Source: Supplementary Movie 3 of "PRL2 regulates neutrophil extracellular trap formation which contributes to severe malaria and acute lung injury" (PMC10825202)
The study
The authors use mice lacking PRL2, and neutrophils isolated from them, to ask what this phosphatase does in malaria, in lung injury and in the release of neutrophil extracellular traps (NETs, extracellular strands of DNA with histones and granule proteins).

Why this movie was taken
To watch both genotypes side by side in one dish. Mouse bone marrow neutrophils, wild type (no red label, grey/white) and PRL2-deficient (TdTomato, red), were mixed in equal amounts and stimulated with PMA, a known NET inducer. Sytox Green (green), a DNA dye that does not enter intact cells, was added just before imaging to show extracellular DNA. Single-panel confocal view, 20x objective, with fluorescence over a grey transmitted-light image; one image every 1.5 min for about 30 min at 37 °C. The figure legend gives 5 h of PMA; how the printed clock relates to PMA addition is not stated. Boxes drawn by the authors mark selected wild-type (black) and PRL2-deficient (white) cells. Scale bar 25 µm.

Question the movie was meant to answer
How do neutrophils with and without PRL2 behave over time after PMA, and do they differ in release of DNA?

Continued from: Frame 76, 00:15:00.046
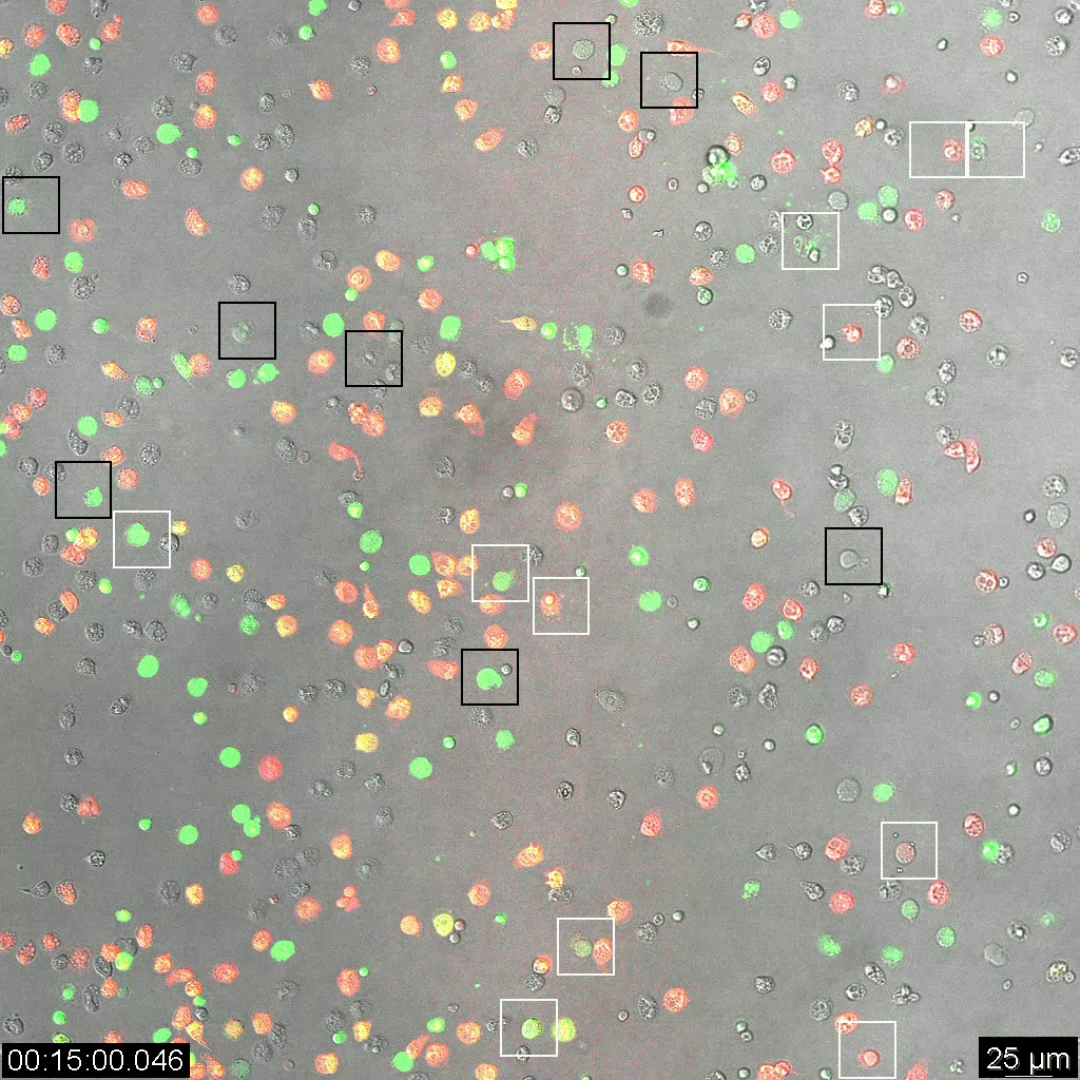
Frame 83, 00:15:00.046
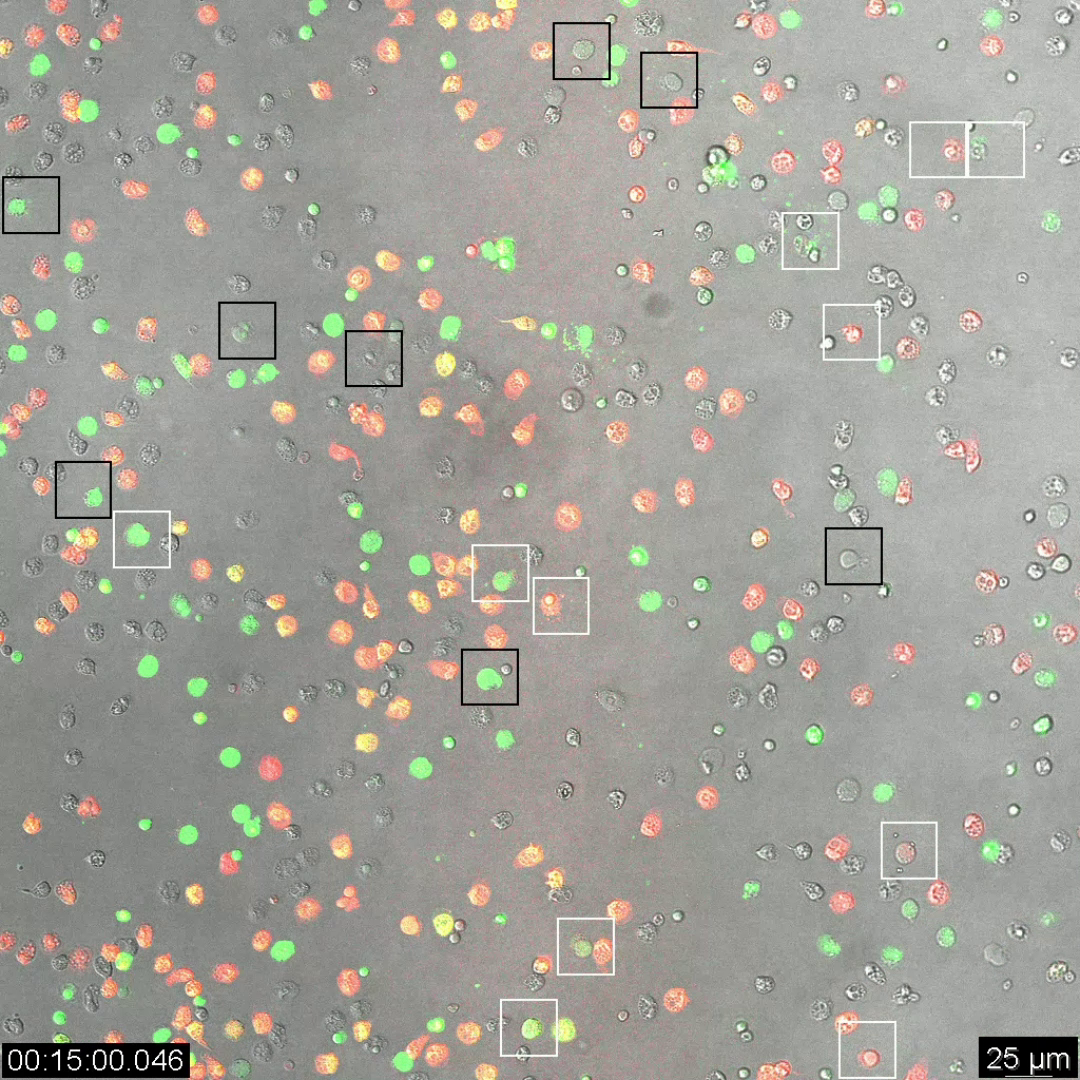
The neutrophils have not visibly changed and the clock has not advanced, so this is the 15-min time point held on screen. It cannot confirm the first leakage in the wild-type cell at the top, or show whether the newly permeable PRL2-deficient cell in the lower pair will release its DNA.

The held view does show how long chromatin can stay together after the membrane fails. The wild-type cell below the centre began to leak by about 4.5 min, yet some 10 min later its Sytox signal still fills a compact, rounded body. The boxed mutant just beside the centre line shows a different state: a brightly TdTomato-positive rounded part is surrounded by small TdTomato-positive specks, with little distinct Sytox signal among them. These are probably cytoplasmic fragments, vesicles or thin retained processes rather than released DNA, so ragged material around a cell is not by itself evidence of a NET.

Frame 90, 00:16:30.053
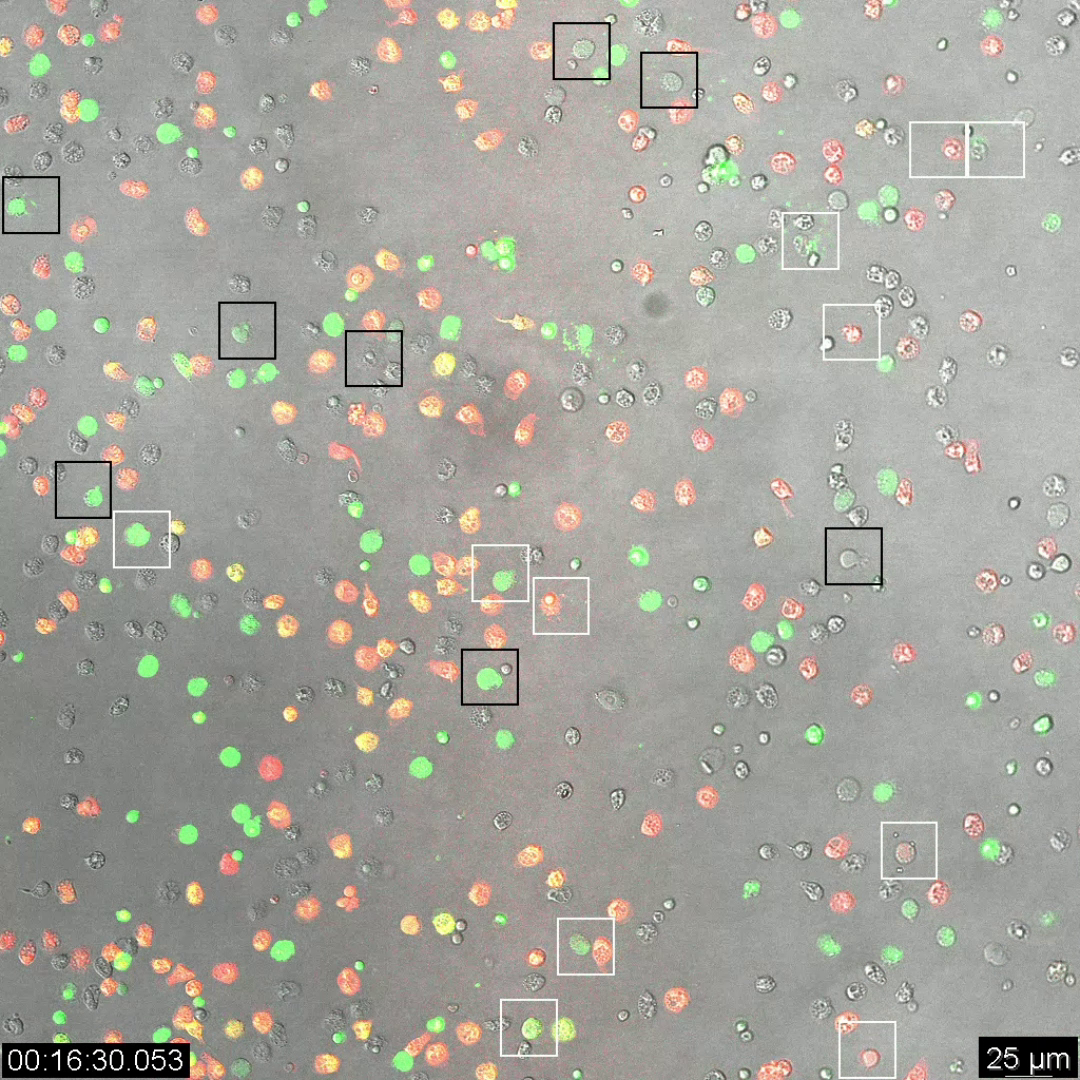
The boxed wild-type neutrophil left of centre and above mid-height is filling with Sytox, its signal rising by more than half while its lobed interior becomes less distinct. Chromatin is probably spreading through the body, or becoming easier to stain, after the membrane has already begun to leak.

A second boxed wild-type neutrophil at the top may be starting to leak too. The cell that had broadened into a pale body turns finely granular with a very faint Sytox tint, so the broadening was probably late swelling or flattening before leakage, although the tint needs confirmation. Neither cell at the top has visible DNA outside.

In the lower boxed pair, the permeable PRL2-deficient cell loses most of its remaining TdTomato and becomes a granular body with a moderate Sytox signal, while its neighbour keeps the marker. Escape of soluble protein fits better than masking, because Sytox is still far from its brightest.

Sytox-positive material remains clustered beside the ruptured mutant toward the upper right, so some released DNA is probably still anchored to its remnant. The smooth wild-type cell right of centre still excludes dye.

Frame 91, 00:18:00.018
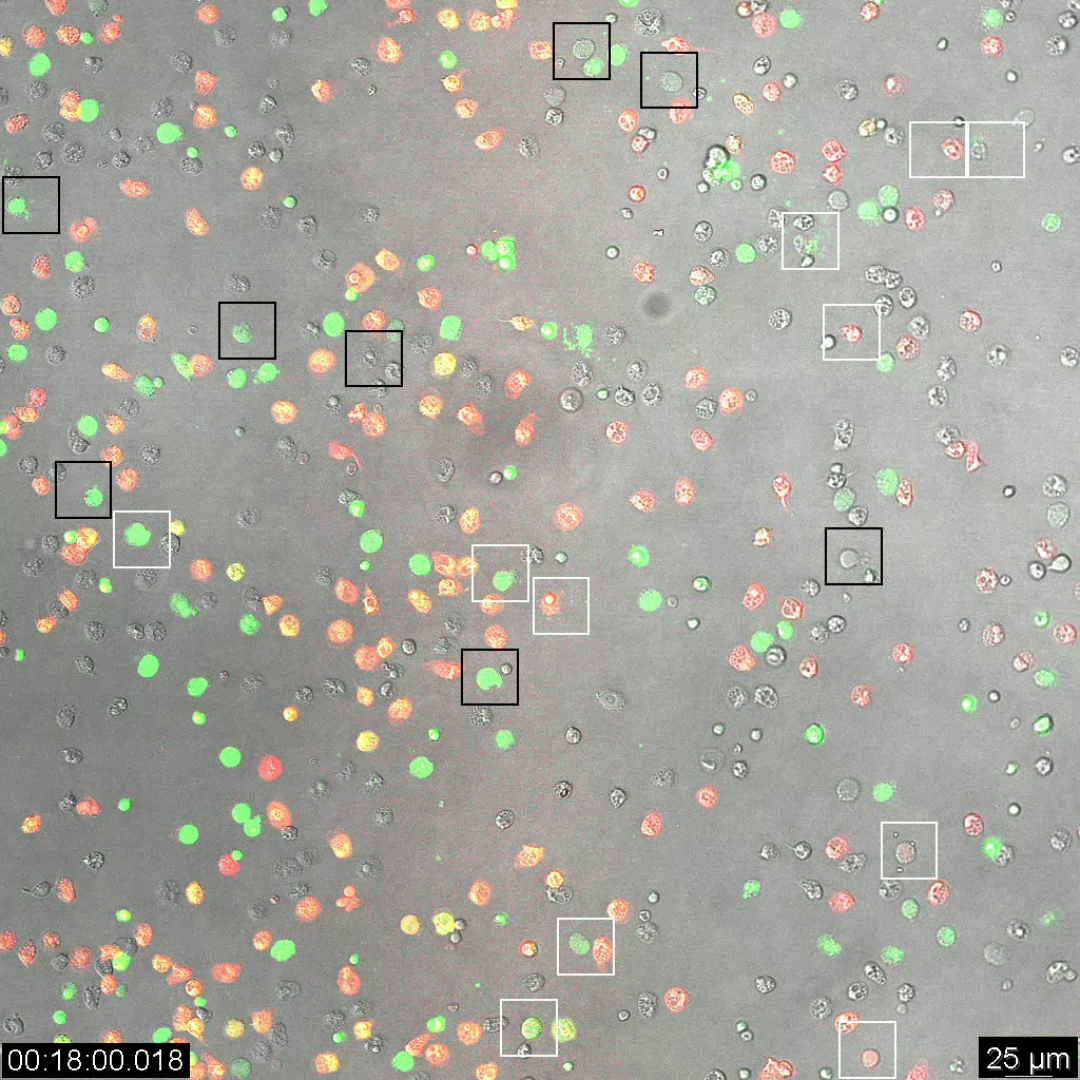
The permeable neutrophils are moving at different speeds. The boxed wild-type cell left of centre and above mid-height keeps filling: Sytox now covers most of its rounded body and its lobed texture is fading. This fits chromatin spreading inside a leaky cell, with no DNA outside. By contrast, the two wild-type cells at the top change little; one keeps its faint tint and the other gains slightly, so dye entry or chromatin access may be limited there. The permeable PRL2-deficient cell in the lower pair also stays compact and changes little.

At the far-left wild-type cell, the material outside is rearranging: the Sytox-positive projection on one side is less evident, and specks now lie along a lower part of its edge. Loose or flexibly tethered chromatin moving in the medium would explain this, while most DNA stays with the body. A Sytox-positive cluster also persists beside the ruptured mutant toward the upper right.

The smooth wild-type cell right of centre still excludes dye. A Sytox-positive particle now lies closer to it, but was already nearby, so it probably drifted in and is not evidence of release from this cell.

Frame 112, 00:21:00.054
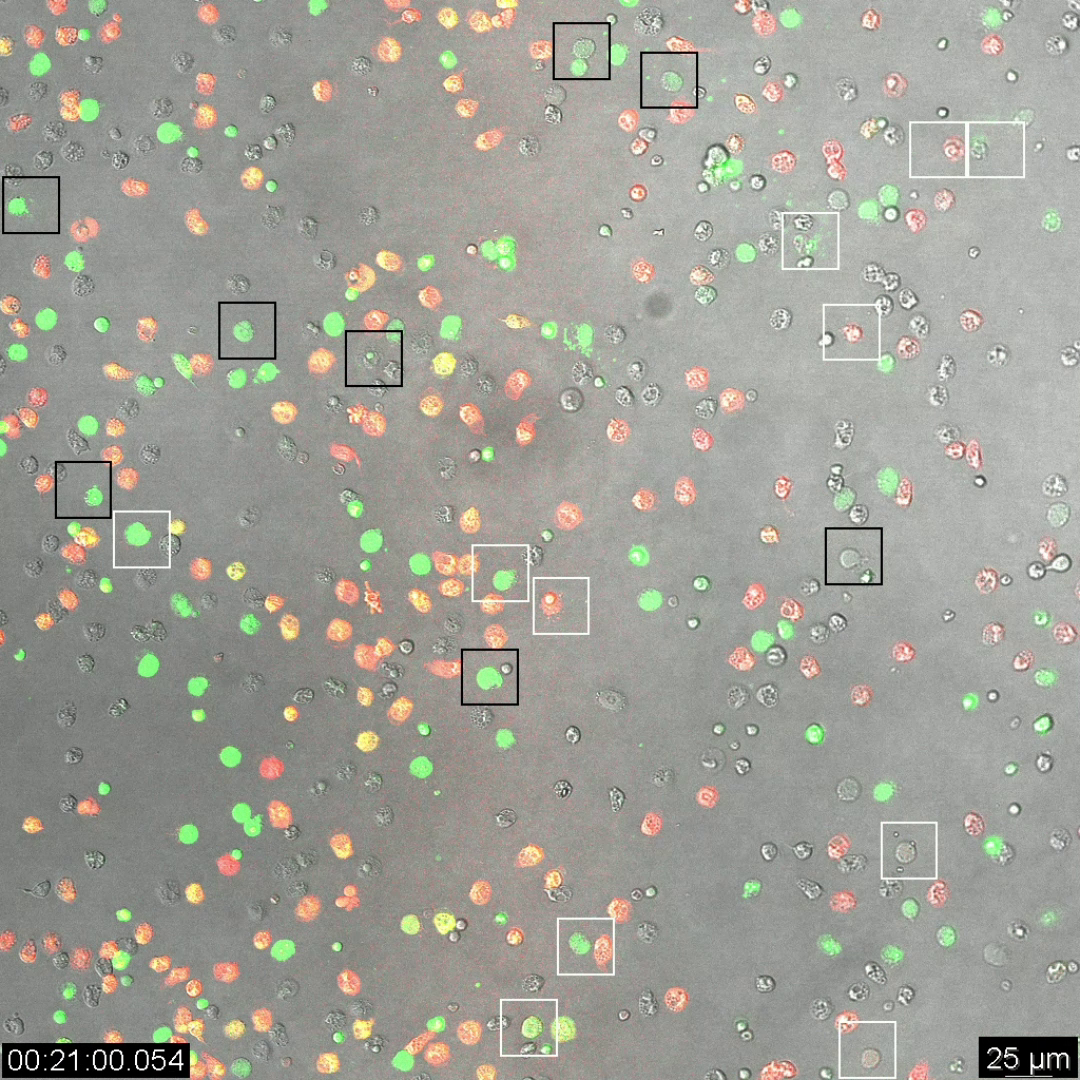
Dye reaches more chromatin in several permeable neutrophils of both genotypes. Both boxed wild-type cells at the top gain Sytox signal, which confirms their leakage, and the permeable PRL2-deficient cell in the lower pair brightens. The wild-type cell left of centre and above mid-height continues its steady rise. All stay compact, with no new DNA cloud outside.

A further boxed wild-type cell, above and left of the centre, starts to leak late in the interval. Sytox appears only in the small rounded core of its flattened body, so dye has probably reached a nucleus whose chromatin has not yet spread through the cell.

The boxed mutant toward the lower right, already paling before this interval, loses most of its remaining TdTomato and turns grey, still round and without clear Sytox. The one at the bottom edge loses about two thirds of its marker. TdTomato had been dimming in all cells on that side, probably through focus, but intact neighbours hold steady across these two intervals, so soluble protein is probably leaking out of these two. If so, membrane failure precedes much DNA staining in them, as in the upper-right pair.

The smooth wild-type cell right of centre still excludes dye.

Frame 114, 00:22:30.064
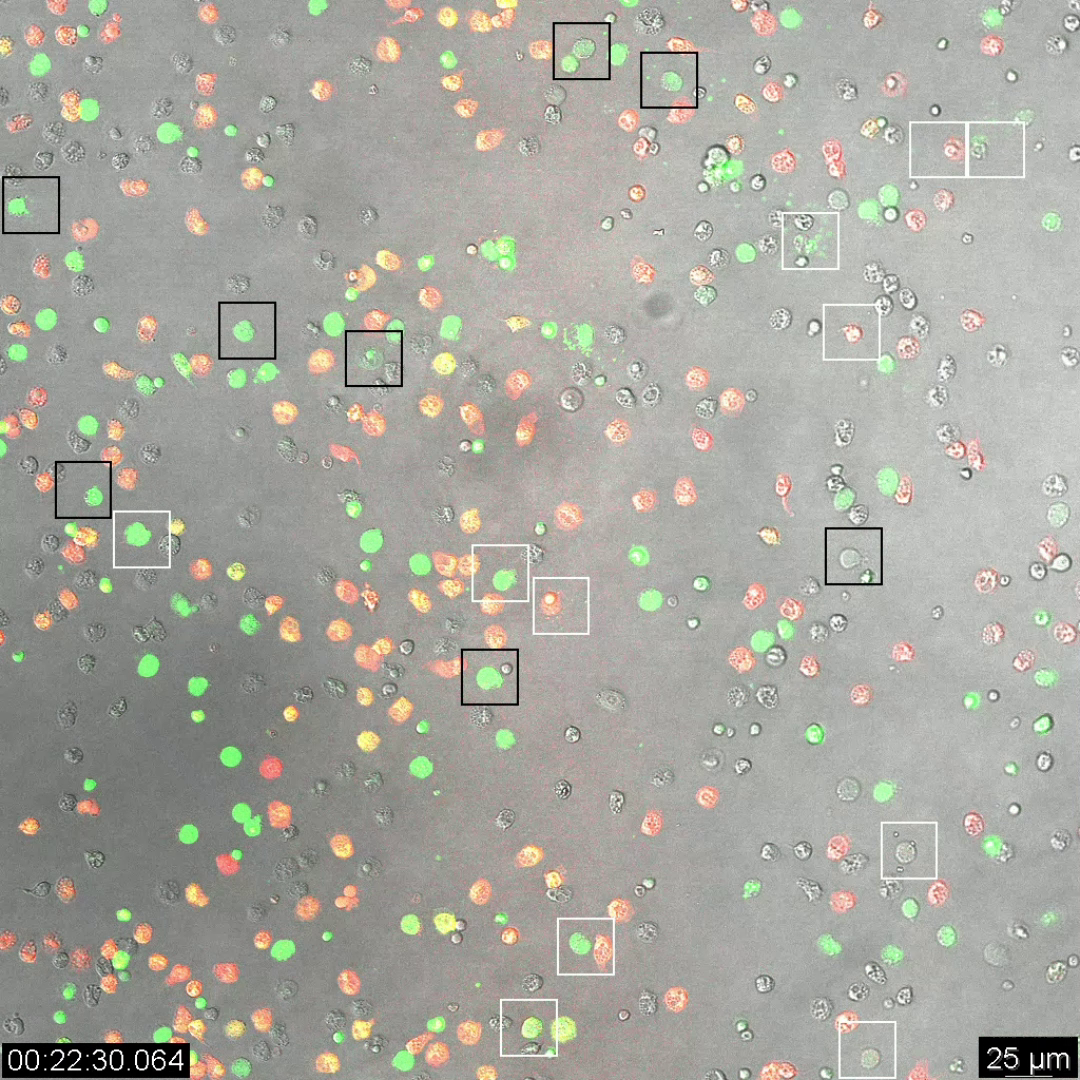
In the boxed wild-type neutrophil above and left of the centre, Sytox spreads beyond the small core it first stained and now covers much of the flattened body as a dim signal. Within 1.5 min, dye has gone from a compact core to the wider cell, so chromatin is probably spilling out of the nucleus inside an already leaky cell. The wild-type cell to its left brightens further but stays compact, and both wild-type cells at the top gain more signal.

The PRL2-deficient cell at the bottom edge, which had lost most of its TdTomato, now takes on a faint Sytox tint. This favours real protein leakage over a focus change and repeats the order seen in the upper-right pair. The round mutant toward the lower right has almost no TdTomato left but still no measurable Sytox rise, so its membrane state remains unclear. Neither shows DNA outside.

Beside the ruptured mutant toward the upper right, the Sytox-positive cluster and scattered specks persist, consistent with tethered chromatin. A spiky TdTomato cell keeps changing its outline, so some mutants still remodel. The smooth wild-type cell right of centre still excludes dye.

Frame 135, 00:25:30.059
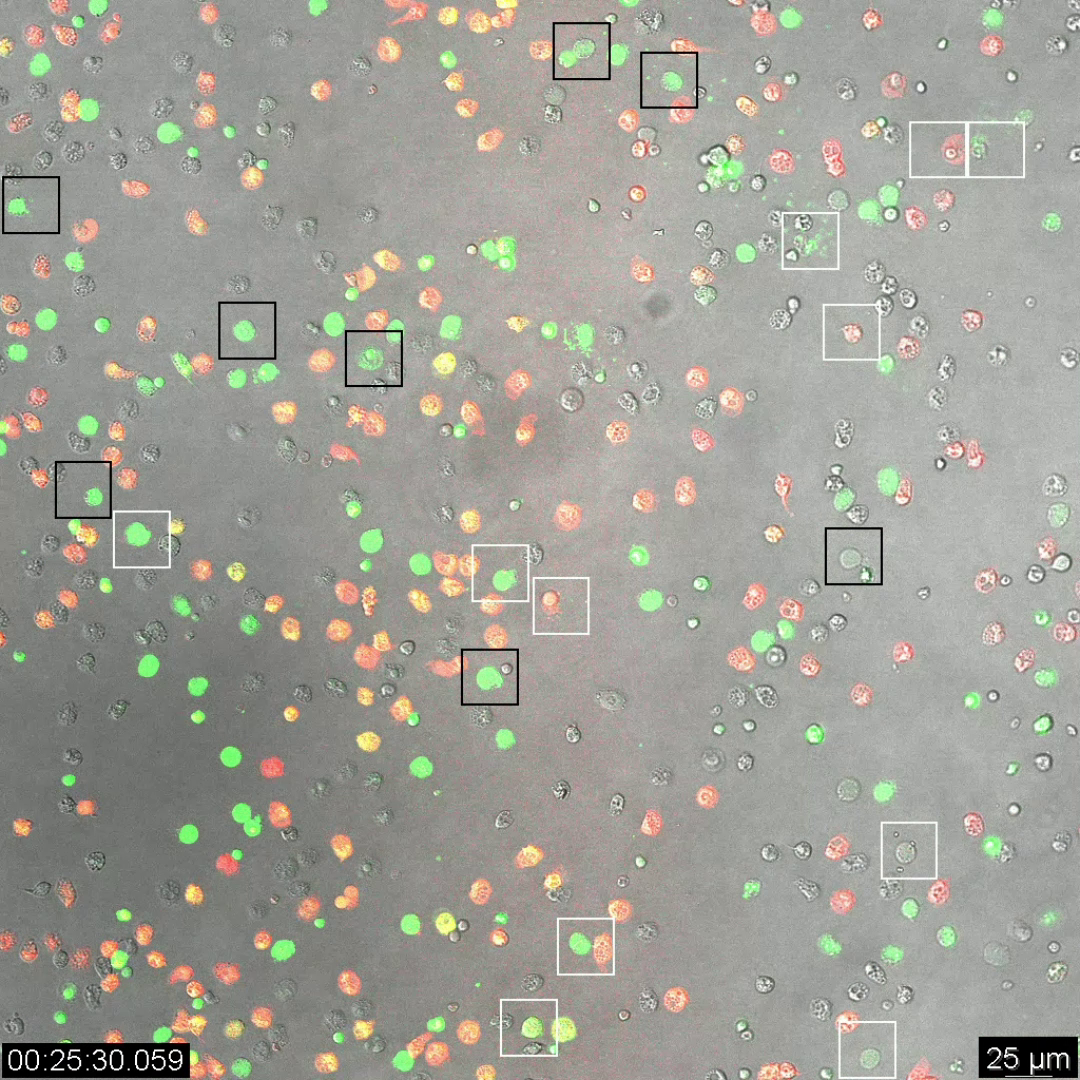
The long-smooth wild-type neutrophil right of centre now seems to be leaving its waiting stage. Its rounded body broadens toward the protrusion beside it, and by the end of the interval it has a faint Sytox tint, about twice its earlier level and above unstained neighbours. The broadening suggests swelling before or as the membrane begins to leak, as in the wild-type cell at the top.

A PRL2-deficient neutrophil that had kept its TdTomato also changes. In the upper-right pair, the remaining TdTomato cell broadens late in the interval, and its signal spreads more evenly around a small, distinct rounded core. Its compartments are probably breaking down as it swells or flattens. It shows no clear Sytox, so its membrane probably still holds. In the mutant just beside the centre line, the bright rounded core swells while the TdTomato-positive part around it shrinks, perhaps nuclear swelling.

Cells already leaking continue to admit dye. The wild-type cell above and left of the centre brightens clearly, and the fading mutant at the bottom edge gains a more definite Sytox tint, supporting its membrane failure; the one toward the lower right changes little. All stay compact.

